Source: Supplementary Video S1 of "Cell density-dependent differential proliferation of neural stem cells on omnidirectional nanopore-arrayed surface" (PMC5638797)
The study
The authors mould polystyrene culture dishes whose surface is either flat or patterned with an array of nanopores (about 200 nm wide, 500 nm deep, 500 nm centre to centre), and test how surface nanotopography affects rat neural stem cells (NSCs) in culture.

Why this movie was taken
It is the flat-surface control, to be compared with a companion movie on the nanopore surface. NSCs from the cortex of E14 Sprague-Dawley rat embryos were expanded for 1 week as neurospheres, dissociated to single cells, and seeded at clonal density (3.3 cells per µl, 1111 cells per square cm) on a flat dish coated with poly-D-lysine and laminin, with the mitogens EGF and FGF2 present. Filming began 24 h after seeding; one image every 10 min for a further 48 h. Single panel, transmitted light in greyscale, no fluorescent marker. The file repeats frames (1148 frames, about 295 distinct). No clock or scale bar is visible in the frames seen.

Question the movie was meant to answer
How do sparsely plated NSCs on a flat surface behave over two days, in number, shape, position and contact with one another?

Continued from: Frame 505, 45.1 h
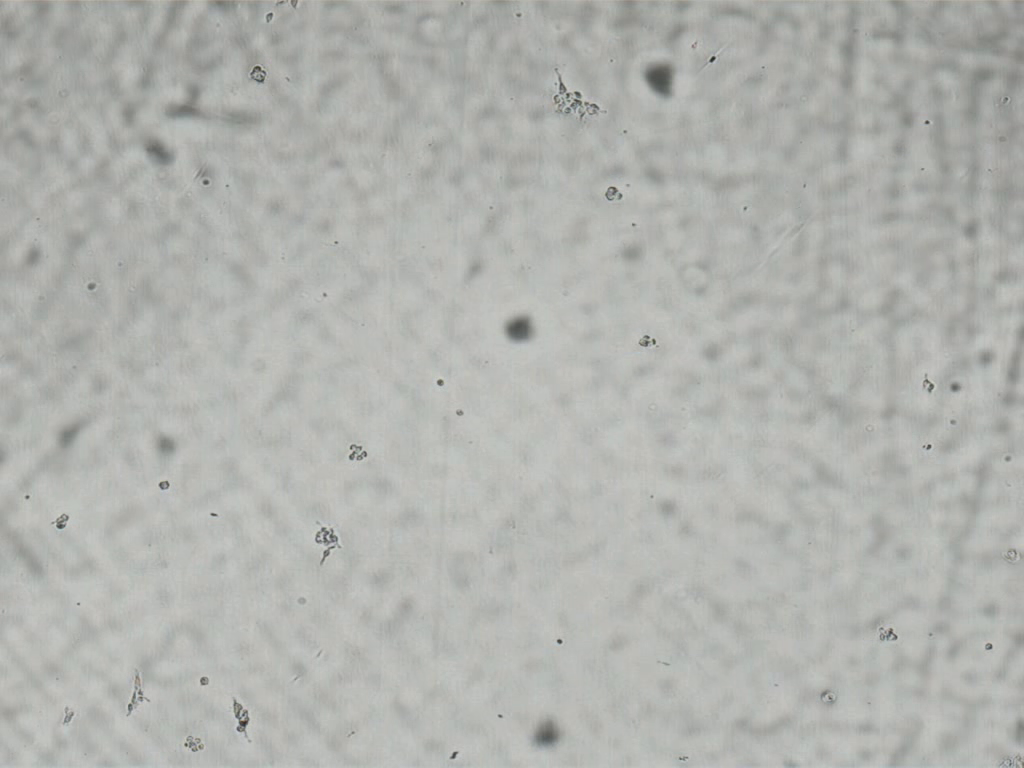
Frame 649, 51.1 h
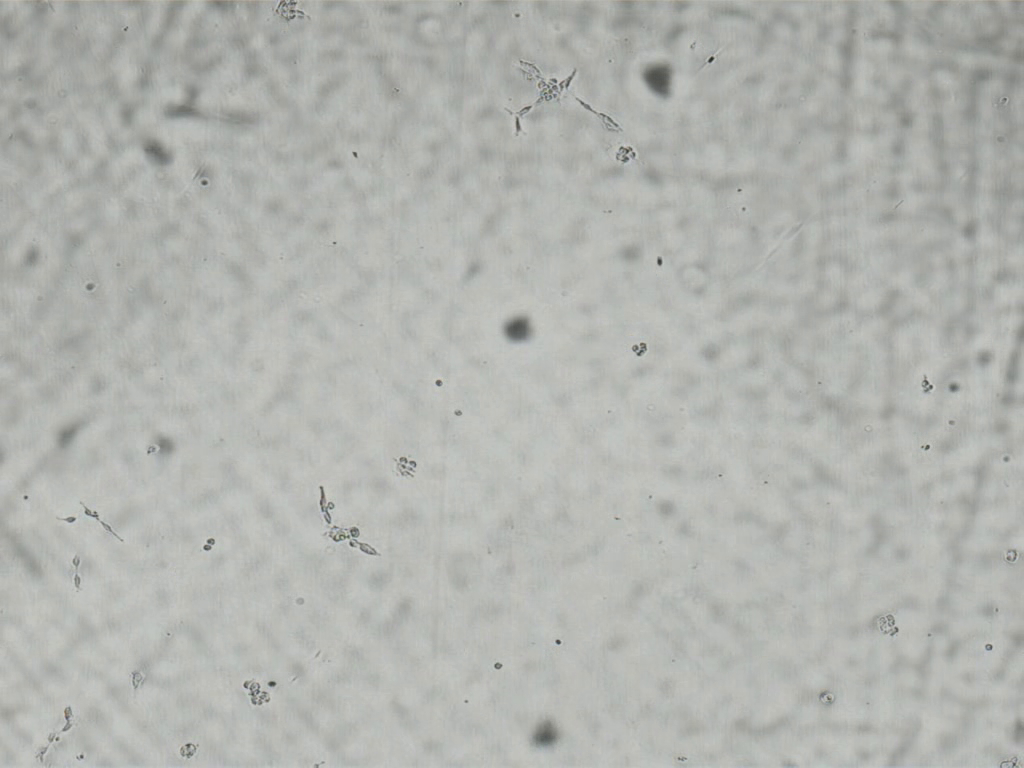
The clones are opening outward, with migratory cells leaving compact cores. The lower-left cluster's spindle-shaped cell first rounds up and comes free at 45.4 h, then is taken back by 45.8 h. The cluster repacks by 46.1 h, then extends two arms that by 51.1 h carry bipolar cells still linked to a rounded core. The upper cluster does likewise from 49–50 h: its arms radiate from a rosette-like centre, probably because rim cells gain traction on laminin while core cells mainly hold one another. The left-hand group disperses furthest, unravelling after 49 h into spindle-shaped cells with long processes; a small round cell passes close by and moves on without staying.

The lone round cell shed near this group has probably divided: it becomes two-lobed at 45.6 h with no other cell approaching, stays two-lobed as it drifts below the group, flattens there by 49.1 h, and by 51.1 h has drawn apart into two spindle-shaped cells. That sequence makes two daughters far likelier than one folded cell. The bodies near the lower-left edge separate at 46.1 h, relink and part again by 50.8 h, so their contacts keep cycling.

The body beside the upper cluster now has about five lobes without a visible merger, consistent with proliferation. Dispersal resembles earlier reversible cycles, so it need not signal differentiation.

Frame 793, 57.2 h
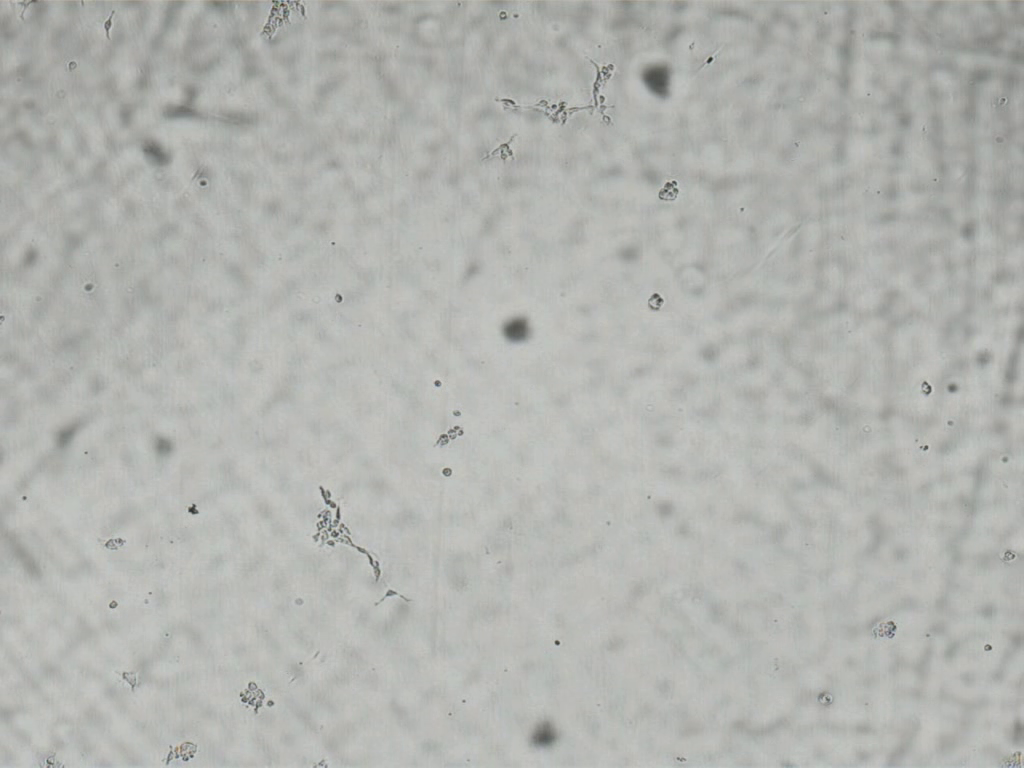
The larger clones are now fragmenting at their rims while other groups retract and regroup, so net spread comes through repeated cycles. The upper cluster scatters by 54 h, partly regathers, then becomes a chain linked by thin processes; by 57.2 h a spread, multicellular group sits apart below it. The lower-left cluster draws its arms in around 54 h, then from 56 h sends out a long chain of spindle-shaped cells, beyond which a branched cell appears to have broken free. Strong traction on laminin at the tips probably overcomes adhesion one contact at a time.

The left-hand group's dispersal did not last: its spindle-shaped cells had already rounded into compact bodies by 52.1 h. The body beside the upper cluster briefly sheds a round cell at 54.2 h and takes it back by 54.5 h, then shows more lobes by 55.2 h with no outside cell seen joining, consistent with division. It extends an arm from 55.8 h and retracts it by 56.7 h.

The daughter cluster shed earlier stays near its parent until after 55 h, then moves away as a short chain. Its trailing cell drops off by 55.8 h and settles just below as a round body.

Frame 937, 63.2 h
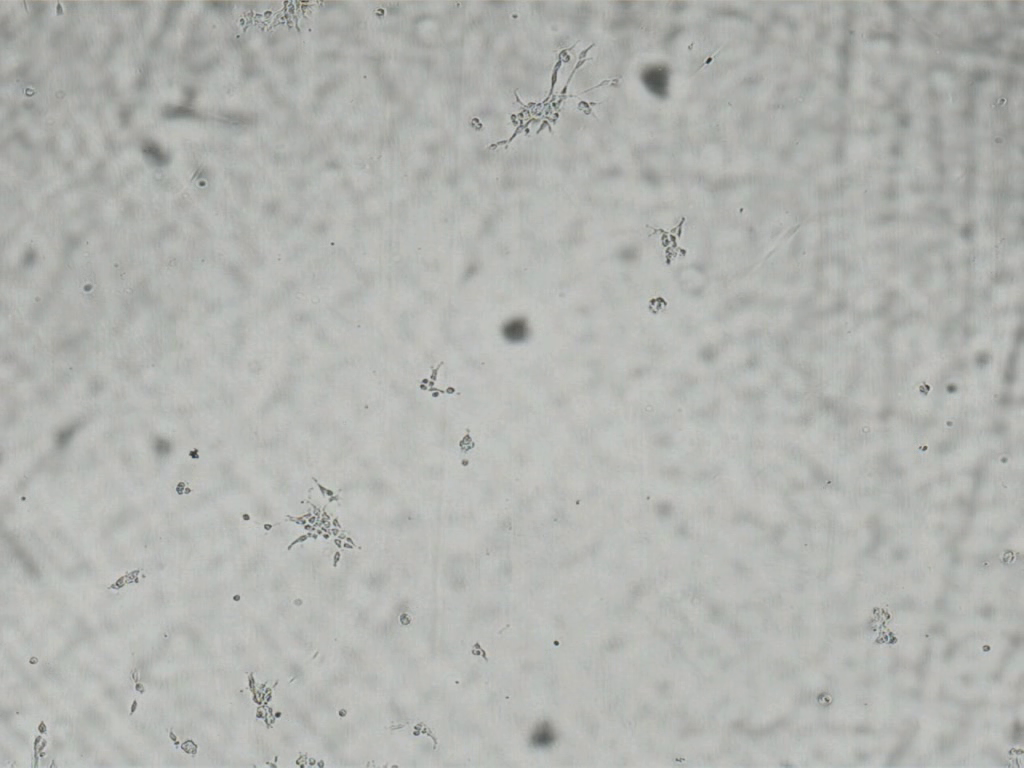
The clones are now splitting as well as shedding single cells, so small new groups form without needing a fresh founder. The daughter cluster takes back the round cell it had dropped, which shows two lobes at 57.5 and 58.5 h and may have divided while apart, and regathers by 59.0 h. It then stretches into a chain by 60.2 h that runs past two small round bodies that had lain motionless above it. By 60.5 h it has parted into two multicellular groups that stay separate, and the two bodies are no longer where they lay. Whether these were quiescent cells, dead cells or debris swept along cannot be told, so mixed ancestry is possible but not shown.

The lower-left cluster's chain relinks to the branched cell by 58.2 h, then loses at least two cells by 59.2 h. A leftward arm follows, breaking into separate bodies by 62.2 h while the core regathers and re-extends short arms. Probably adhesion fails wherever traction thins a contact, whereas the multiply bonded core holds.

The upper cluster absorbs the group below it, then radiates long spindle-shaped arms. The body beside it extends a small chain at 60.2 h and recompacts by 61.2 h: dispersal remains reversible.

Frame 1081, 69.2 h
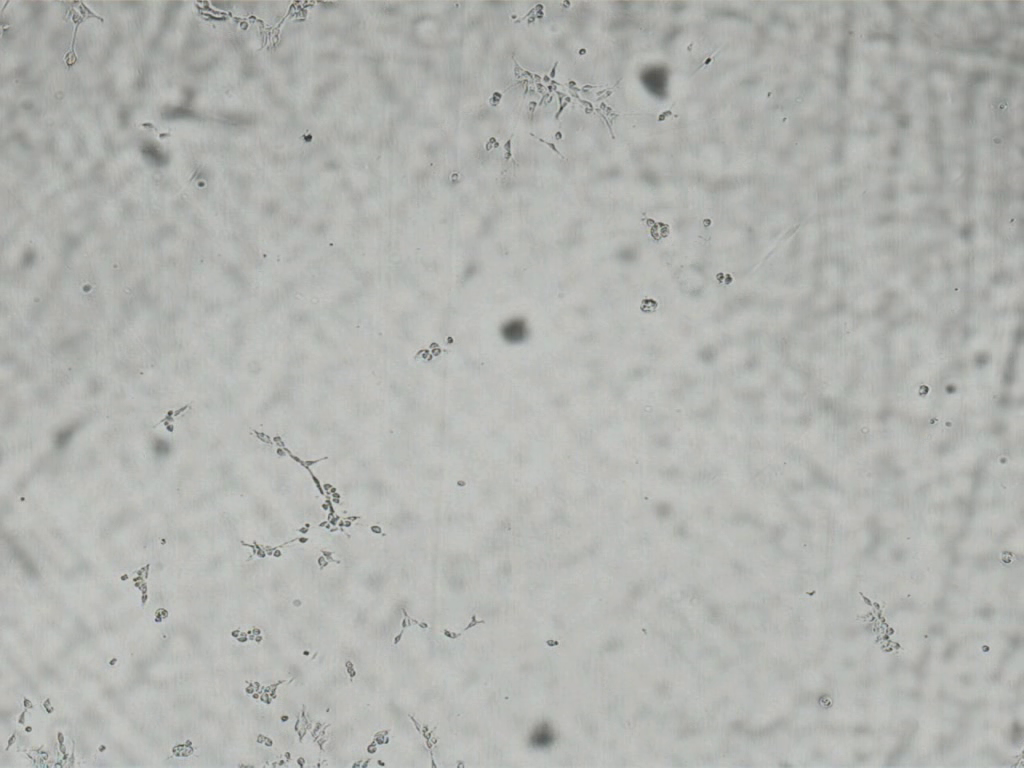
The large clones are now unravelling through their cores, which corrects my earlier view that only the rims give way while the multiply bonded core holds. The lower-left cluster first pulls in its radiating arms and packs into a column by 64.2 h, sheds and apparently recaptures end cells at 66–67 h, then by 69.2 h is drawn into a long, curved chain with only a small knot of round cells left. Opposed traction on laminin at the two ends probably rearranges cells along the chain while adhesion keeps it continuous.

A four- or five-lobed group, apparently from the daughter cluster, passes this chain at 67–68 h without visibly joining, so proximity does not guarantee adhesion. Its mid-field counterpart apparently takes back a spindle-shaped cell by 67.2 h.

The upper cluster breaks into branched groups by 68.2 h and partly reconnects, leaving cells below. The body beside it ends as several pieces. The lower-right clone alternates between flattened and stretched forms and by 67–69 h is drawn into a loose chain. The four-lobed clone that settled early in mid-field, by contrast, stays compact with about five lobes, so growth and dispersal differ widely between clones under the same mitogens.

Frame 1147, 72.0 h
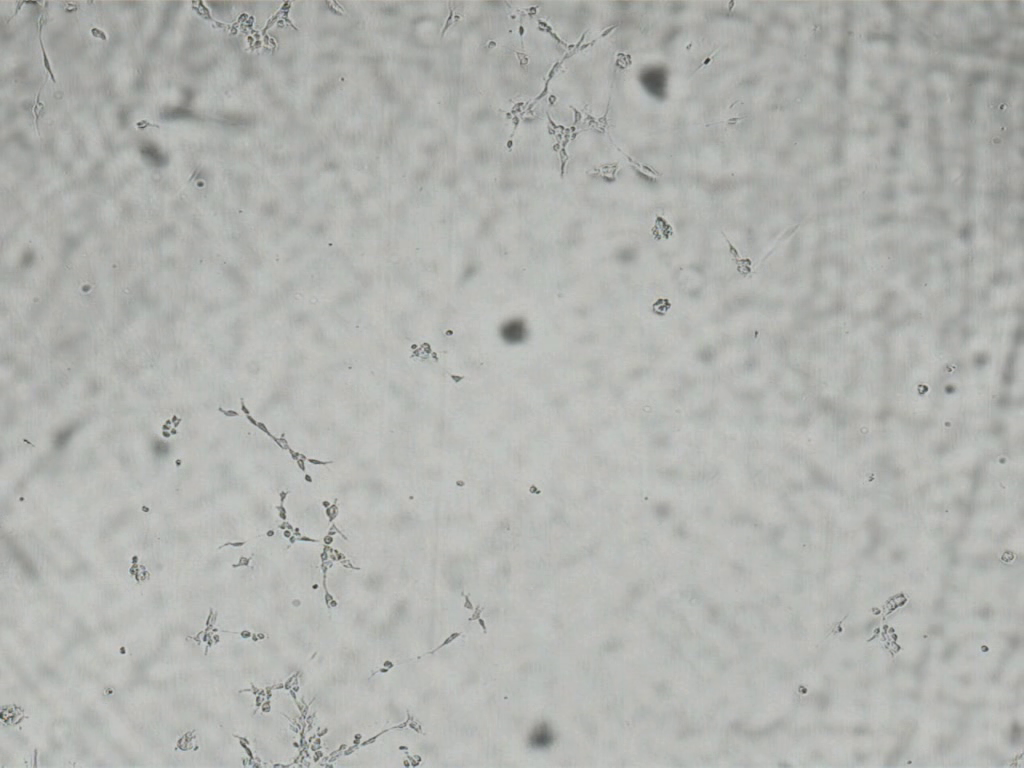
The clones end the film as shifting networks, because traction and adhesion keep reversing each other's effects. The lower-left cluster's chain first reconnects to its left-hand arm by 69.7 h, then thins along its upper limb. A gap opens at 71.1 h, and by 72.0 h a line of spindle-shaped cells lies apart from a branched group, so adhesion did not keep the chain continuous for long. The linked cells to its lower right likewise draw into a line by 71.5 h, then part.

Adhesion gains ground elsewhere: scattered cells at the lower edge join into a branched network. The mid-field group extends a spindle-shaped cell at 70.6 h and loses it by 71.1 h, while the lower-right clone compacts, then splits open.

A small group left of the chain regathers a stray cell, then goes from about three lobes to six, suggesting division, though unstacking remains possible. Over two days, division and merging probably enlarged clusters while migration repeatedly divided them, so a cluster is not reliably one clone.

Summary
Neural stem cells grow under EGF/FGF2 while two mechanical influences compete: traction on laminin, which stretches and scatters cells, and cell-cell adhesion with cortical contraction, which gathers them. The molecules are inferred, since nothing is labelled. At 24 h most cells are round, alone or in small groups, and a few are spindle-shaped. By 25–26 h contacts are already breaking and re-forming. Round, poorly spread bodies are carried back and forth by up to about six cell diameters in ten minutes, while spread groups hardly move. From 28 to 39 h several clusters gain lobes, probably by division: a pair near the lower-left edge opens into about four bodies, and the lower-left cluster goes from about five cells to roughly ten lobes, including a two-lobed body that merges at 37.7–37.9 h. From 40 h clusters shed spindle-shaped pieces, and one becomes a new group. From about 49 h the larger clusters repeatedly extend radiating arms and chains, then partly retract. By 60.5 h the daughter group has split in two. From 69 to 72 h the lower-left cluster unravels and breaks apart, while cells at the lower edge join into a branched network. Other clones remain compact: one mid-field clone has four lobes by 28.4 h and still only about five or six late in the film.

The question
The movie answers this partly. Cell number clearly rises, comparing 24.0, 57.2 and 72.0 h, and the area covered by cells grows over threefold between 45 and 69 h, although spreading contributes, and stacking and entry across the edges prevent an exact count. No cleavage is resolved; the best case for division is a shed round cell that becomes two-lobed at 45.6 h and separates into two cells by 51.1 h. Shape cycles between round and spindle-shaped or branched, with extended chains more prominent late (57.2 and 72.0 h) than at 33.0 h. Positions change unevenly, and the fastest moves are probably drift of weakly attached cells rather than migration. Contacts are reversible: cells separate at 25.0 h, rejoin by 25.9 h, disperse at 33.0 h and regather by 39.1 h. The film cannot show cell fate or lineage. In the sampled times of the companion nanopore movie, groups stay mostly compact, without such long late chains, but one field of each cannot establish an effect.

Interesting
1. Clusters can gain outside cells even at clonal density, as when a wandering two-lobed body is taken into the lower-left cluster at 37.7–37.9 h. Cluster size may therefore misreport proliferation, as others have argued for neurospheres (PMC3367915). I am fairly confident of the merging, but not of the ancestry, since a cluster may be recapturing its own cells. Mixing differently labelled NSCs and tracking nuclei would measure it.

2. Larger, older clusters send out more arms, while several small groups and the lone round cells stay compact, and the mid-field clone barely grows. Neighbours may promote spreading through secreted matrix or signals, clones may differ in cycling or attachment, or culture age alone may explain part of it. Confidence is low to moderate. Seeding single cells and preformed clusters together, with or without conditioned medium, would separate these, with staining for nestin, Sox2 and neuronal markers to check for differentiation.

3. Whole groups extend and then round up within hours, which suggests coordinated contractility rather than one-way dispersal. I am confident of the cycling but not its cause; mitotic rounding or disturbance of the medium could contribute. Live actin and nuclear reporters, with ROCK, myosin or N-cadherin inhibition, would test it.

